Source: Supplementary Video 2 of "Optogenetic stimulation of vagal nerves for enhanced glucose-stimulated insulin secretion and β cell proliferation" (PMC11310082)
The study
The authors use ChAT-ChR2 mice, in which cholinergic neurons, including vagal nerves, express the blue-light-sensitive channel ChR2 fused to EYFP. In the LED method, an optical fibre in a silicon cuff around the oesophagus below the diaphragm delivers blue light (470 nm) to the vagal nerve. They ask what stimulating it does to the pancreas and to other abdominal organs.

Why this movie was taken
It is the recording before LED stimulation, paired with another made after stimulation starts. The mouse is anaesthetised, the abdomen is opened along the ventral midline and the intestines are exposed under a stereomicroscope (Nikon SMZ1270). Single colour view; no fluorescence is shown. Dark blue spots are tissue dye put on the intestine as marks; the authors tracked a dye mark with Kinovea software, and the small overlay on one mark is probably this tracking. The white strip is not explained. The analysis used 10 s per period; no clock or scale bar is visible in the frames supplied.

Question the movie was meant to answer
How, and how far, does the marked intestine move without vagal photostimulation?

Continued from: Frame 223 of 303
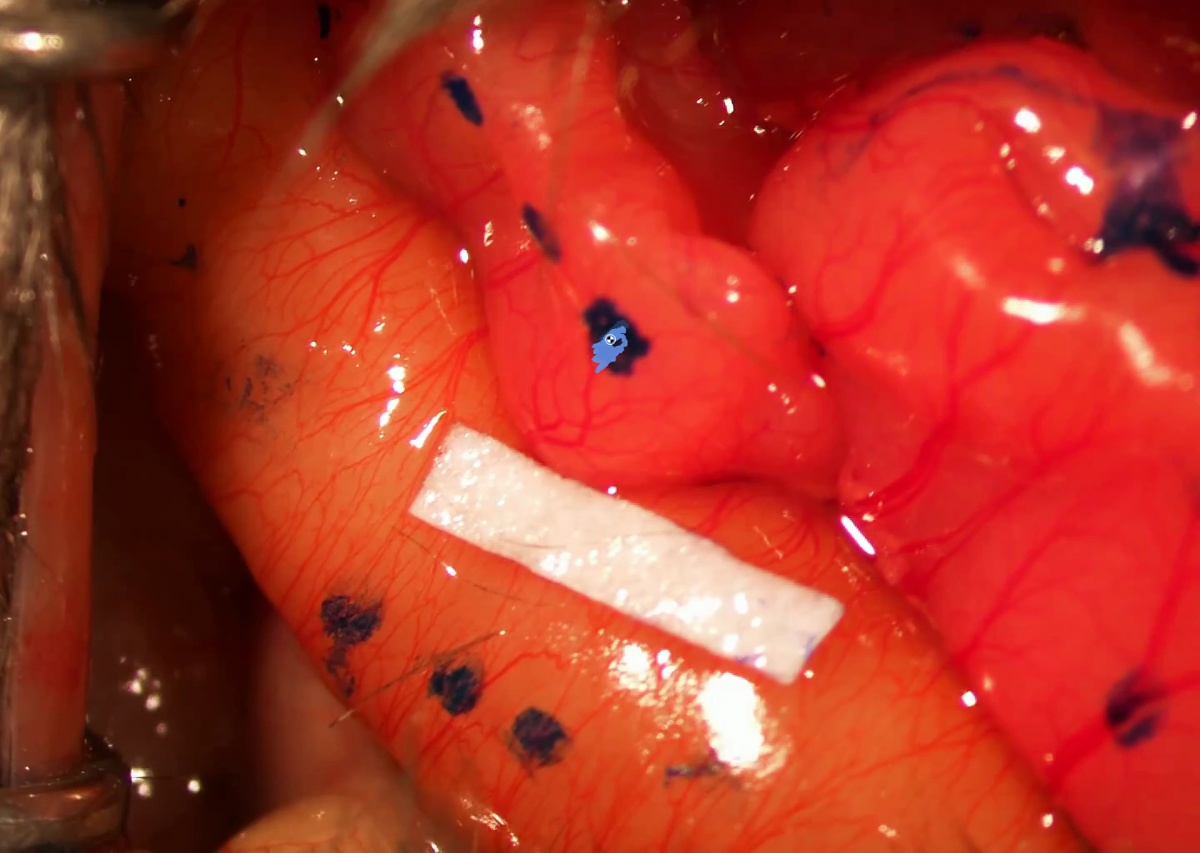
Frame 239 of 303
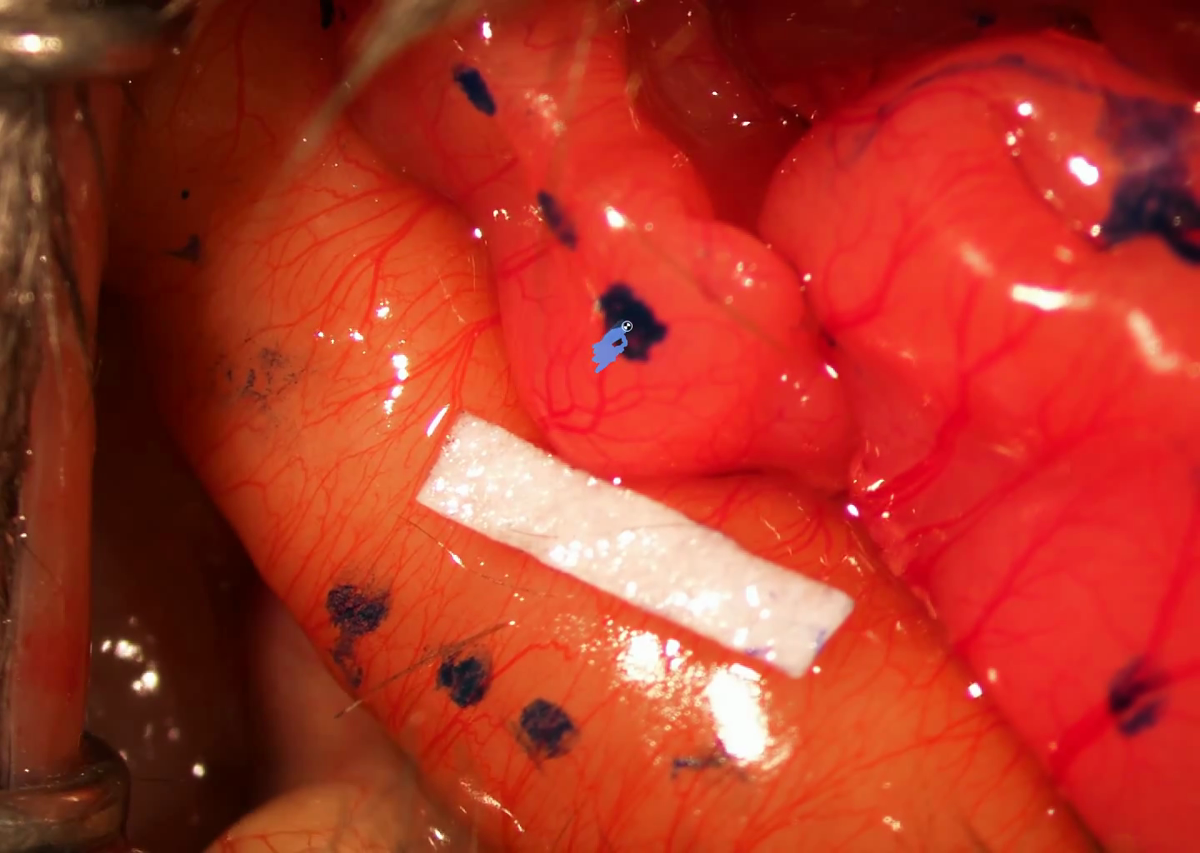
The gut springs back from the breath and rests, which fits passive recoil of an unexcited tube better than a muscle contraction. Most of the return is done by frame 228, and the loops nearly stop by 231, so frame 223 was indeed close to the peak. The next push is due near 247-248.

The tracked mark recoils almost twice as far as the wide loop's marks, then creeps slightly farther until about 236. Its three marks move the same way, the uppermost a little less. The roughly 1% widening during the push is reversed and the upper pair ends slightly closer than before it. Elastic stretch or tilt recovering explains the reversal; the small excess could be more tilt or faint longitudinal shortening.

The tracking point now sits at the far end of its drawn path, while the wide loop rests slightly back from where it lay before this push. The tracked loop's resting place is therefore drifting partly on its own, both across breaths and in the pauses between them. Mesenteric settling could do this, as could weak sustained tone, but no constriction ring forms.

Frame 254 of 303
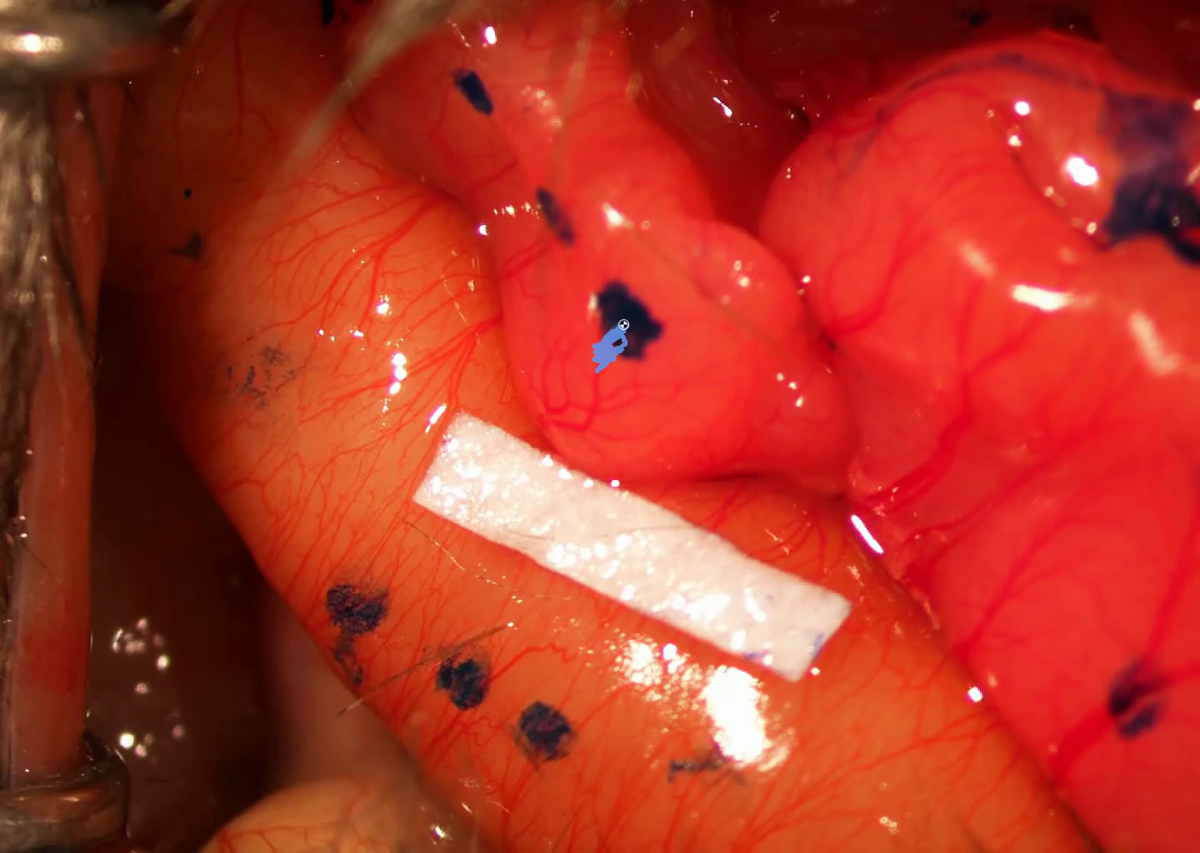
The gut takes another brief push, almost certainly a breath, and recoils without a visible contraction. The loops are still to frame 241, are displaced together by 244, remain partly displaced at 247 and are mostly back by 249. This push peaks near 244-246, slightly earlier than the 247-248 I predicted. A living respiratory rhythm varies from breath to breath, so this modest shift does not call for a gut-muscle source.

The return is not perfectly uniform. Between 249 and 254, the far end of the strip on the wide loop settles slightly lower, while the tracked mark ends a little nearer the wide loop's flank. The tracked loop's upper two marks lie perhaps a few percent closer together, but the lower pair keeps its spacing, so this is too small and local to separate tilt from longitudinal shortening. The crease persists without becoming a travelling ring, leaving steady tone or a fold possible, but not peristalsis.

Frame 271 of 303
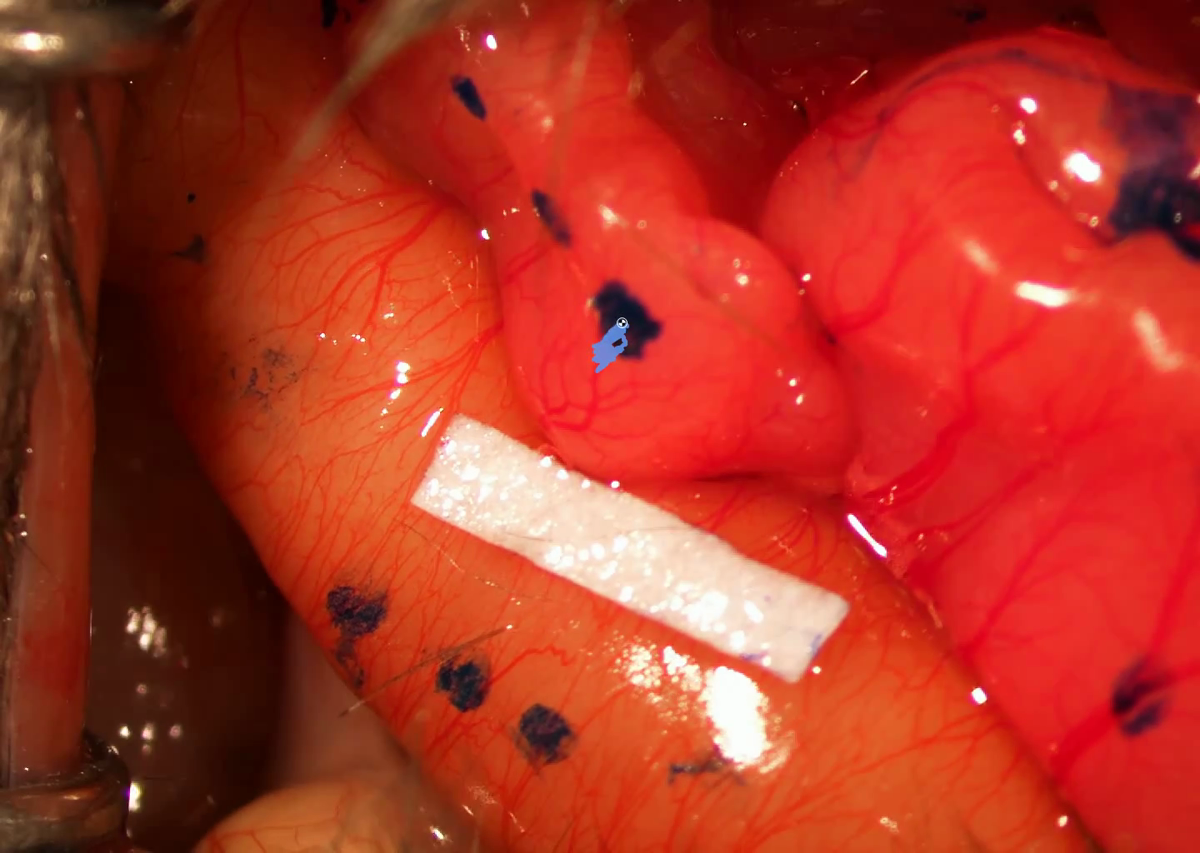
The gut rests through most of this interval and then takes another brief push, again almost certainly a breath, without a visible contraction. The tracked mark and wide loop hold almost still from 254 to 263, begin moving by 265, are strongly displaced at 268 and are nearly back by 271. The push follows the previous one by about 23 frames, so the breathing rhythm persists. The two loops travel a similar distance in the same direction, as expected if one pressure pulse carries both.

At 271 the tracked loop's uppermost mark lies slightly nearer its neighbour, by roughly 2%, continuing the small approach noted at 254, while the lower pair changes by only about 1%. Weak longitudinal shortening could do this upstream, but the upper wall may simply be tilting or still recoiling, since the bulging loop also remains slightly displaced. The crease neither deepens clearly nor travels, so without light the marked gut still shows mostly passive motion.

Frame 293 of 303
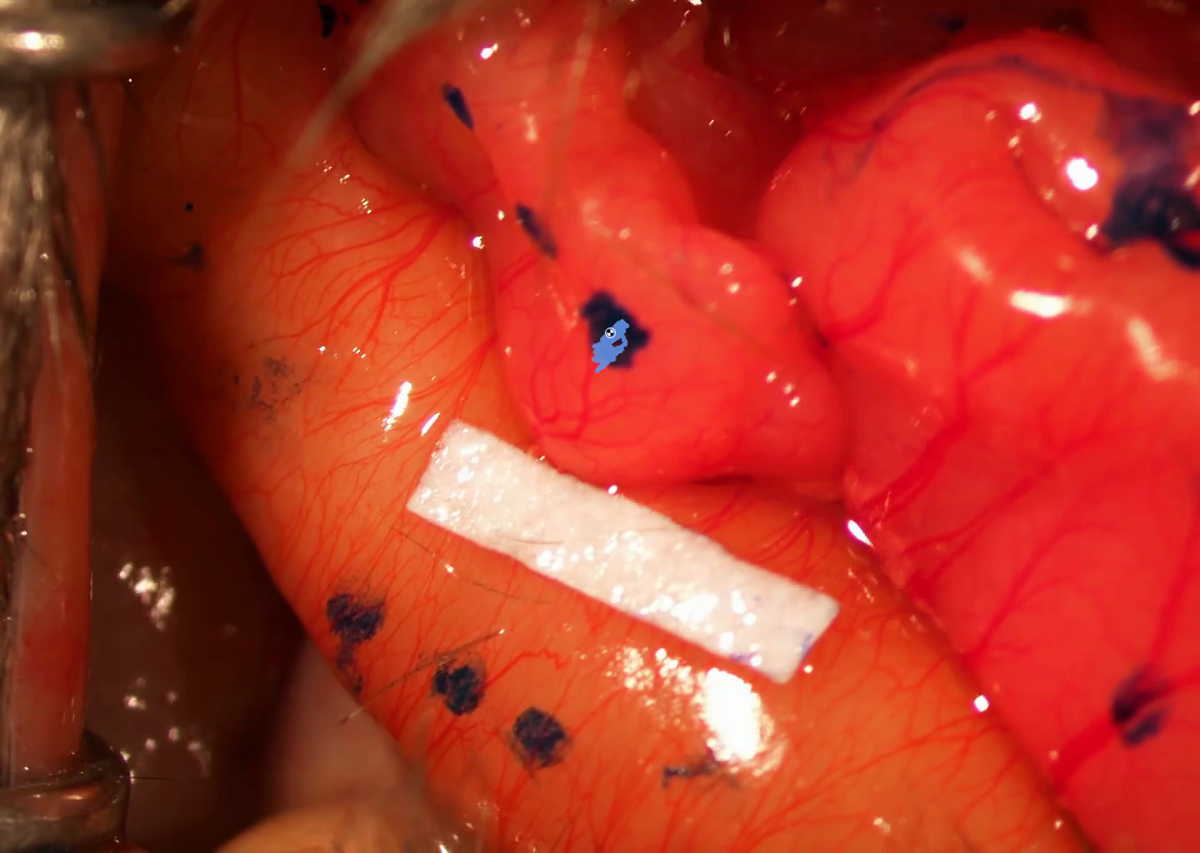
The gut rests for most of this interval, then is pushed by what is again almost certainly a breath, with no visible contraction of its own. Every loop holds nearly still from 271 to 286. By 289 they have shifted together, they peak near 291, and at 293 the tracked loop is already about halfway back. The peak falls about 24 frames after the previous one near 267, as the rhythm predicts.

The tracked mark moves toward the wide loop's flank, about one and a half times as far as the wide loop's own dye row moves in much the same direction, consistent with a looser mesenteric attachment. The tracked loop's three marks travel together, though the uppermost goes less far. Through the rest, the upper pair stays as close together as at 271, so the approach noted at 254 and 271 persists until the breath arrives; the push then opens it by about 2%. A shove that changes this spacing without any contraction favours tilt, but the persistence at rest means weak, sustained longitudinal shortening is not excluded. The lower pair changes by only about 1%, and the crease does not travel as a ring. Breathing explains the quick motion, but not this slower change.

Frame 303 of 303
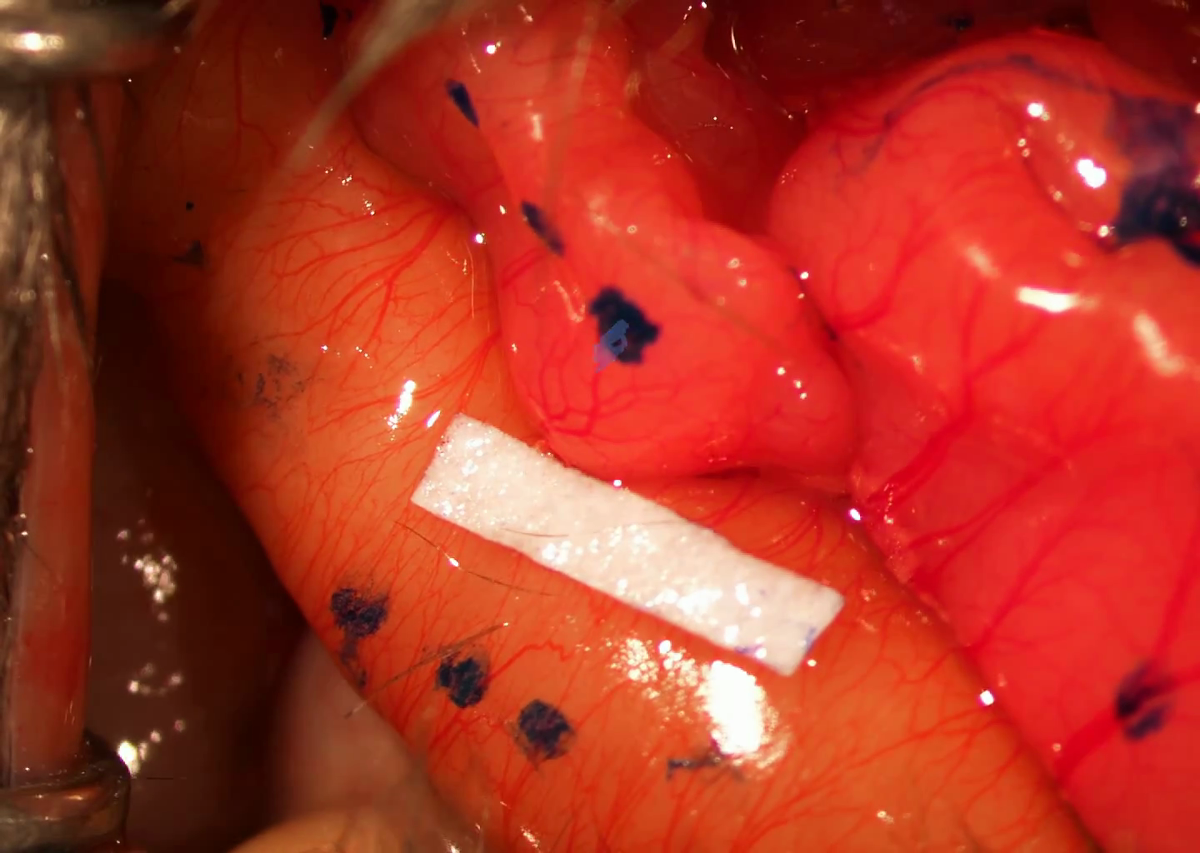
The gut recoils from the last breath and comes to rest, again as a passive tube would. Most of the return is over by about frame 298, and the loops barely move after that. All of them move the same way, away from the retractor. The tracked mark and the bulging loop's upper dye patch travel only a little farther than the wide loop's dye row. The tracked loop's marks keep their spacing to within about 2%, so longitudinal muscle does not visibly shorten, and its persistent crease never became a travelling ring.

Without light, then, the marked gut moved only a little: its drawn path, now fading as tracking apparently ends, is no longer than the dye mark itself. Breathing probably drives the quick jerks, each carrying the mark about a quarter of its length. The slow drift of its resting place is about twice that size, and settling, hidden bowel or weak tone could cause it. Pacemaker cells may still cycle, but enteric excitation seems too low for propulsive contraction. Stimulated vagal input would have to produce motion that is larger, or that clearly changes the gut's shape, to stand out.

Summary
The intestinal wall has its own pacemaker cells and enteric neurons, and vagal cholinergic fibres adjust how strongly its muscle responds. Here, without light, the gut shows two motions, read at an assumed 10 s for 303 frames. Brief pushes recur every 22-25 frames (near 7, 30, 53, 76, 101, 125, 150, 174, 198, 222, 245, 267 and 291), roughly 75 per minute. They shift neighbouring loops together, recoil fast and nudge the retractor slightly the opposite way, so breathing is almost certainly the cause. Pushes at a similar interval continue in the paired recording with light, so they are not what stimulation adds.

Beneath them, the tracked loop's resting position wanders: one way until about frame 70 (2.3 s), back by 100-125 (3.3-4.1 s), then out again to about 250 (8.3 s), with slight return by the end. This wander spans about twice the excursion of a breath. The wide loop drifts too, by about two thirds as much and partly in step, so part of the cause is shared. No ring constriction travels along either marked loop, so peristalsis is not visible.

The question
The marked intestine moves only slightly: quick breath-like jerks of about a quarter of the mark's length, and a slow, partly reversing drift spanning nearly half of it. Between frames 1 and 303 the tracked mark shifts by somewhat under half its own length, and the drawn path stays shorter than the mark. It ends farther from the wide loop's flank, because that loop drifts in a different direction; frames 1, 79, 152, 223 and 303 show this.

How far, in absolute terms, is only approximate. In a companion recording (Supplementary Video 4) a similar white strip is labelled 0.50 cm. If this strip is also 5 mm long, each breath moves the mark about 0.2 mm, the drift spans about 0.4 mm, and the net shift is about 0.35 mm; the strip lies on a curved wall, so these are rough.

In the paired recording after stimulation the same mark travels roughly four times the whole resting drift seen here, its loop changes shape, and the lower two marks come about 15% closer. Here those two stay within 3%. This movie is thus a quiet baseline, but one animal over 10 s cannot establish the effect, and displacement alone cannot say whether the slow drift is muscle activity. Contractions of isolated mouse intestine come in clusters about once a minute (PMC7817771), so a short baseline could also fall in a quiet gap.

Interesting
First, the slow wander spans nearly 180 frames between its two high points, about 6 s, about four times the 1.5 s expected of mouse slow waves (PMC7817771). It could be weak tone, motion of hidden bowel or mesenteric settling. I am unsure, with fewer than two cycles seen. Longer recordings with atropine or nicardipine and wall electrodes would test this.

Second, the tracked loop's upper two marks come closer by 3-4% near frame 70, reopen fully by about 110, and are about 8% closer at 270-286 before opening to about 4% at the end. Breaths open the same spacing by 1-2% without contraction, so tilt can change it, but weak longitudinal shortening is not excluded; confidence is low. The wide loop's row instead grows up to 5% longer. Two-camera, three-dimensional tracking or muscle calcium imaging would separate these causes.

Third, some breaths coincide with a shift in the loops' resting positions, as near frames 101, 125 and 222, but the tracked loop drifts about as much in the pauses as across the pushes. Breathing may free loops held by friction, yet it cannot be the only cause of the drift. I am sure of the rhythm, less so of the slip. Recording respiration and briefly pausing ventilation under neuromuscular block, with and without light, would test it.

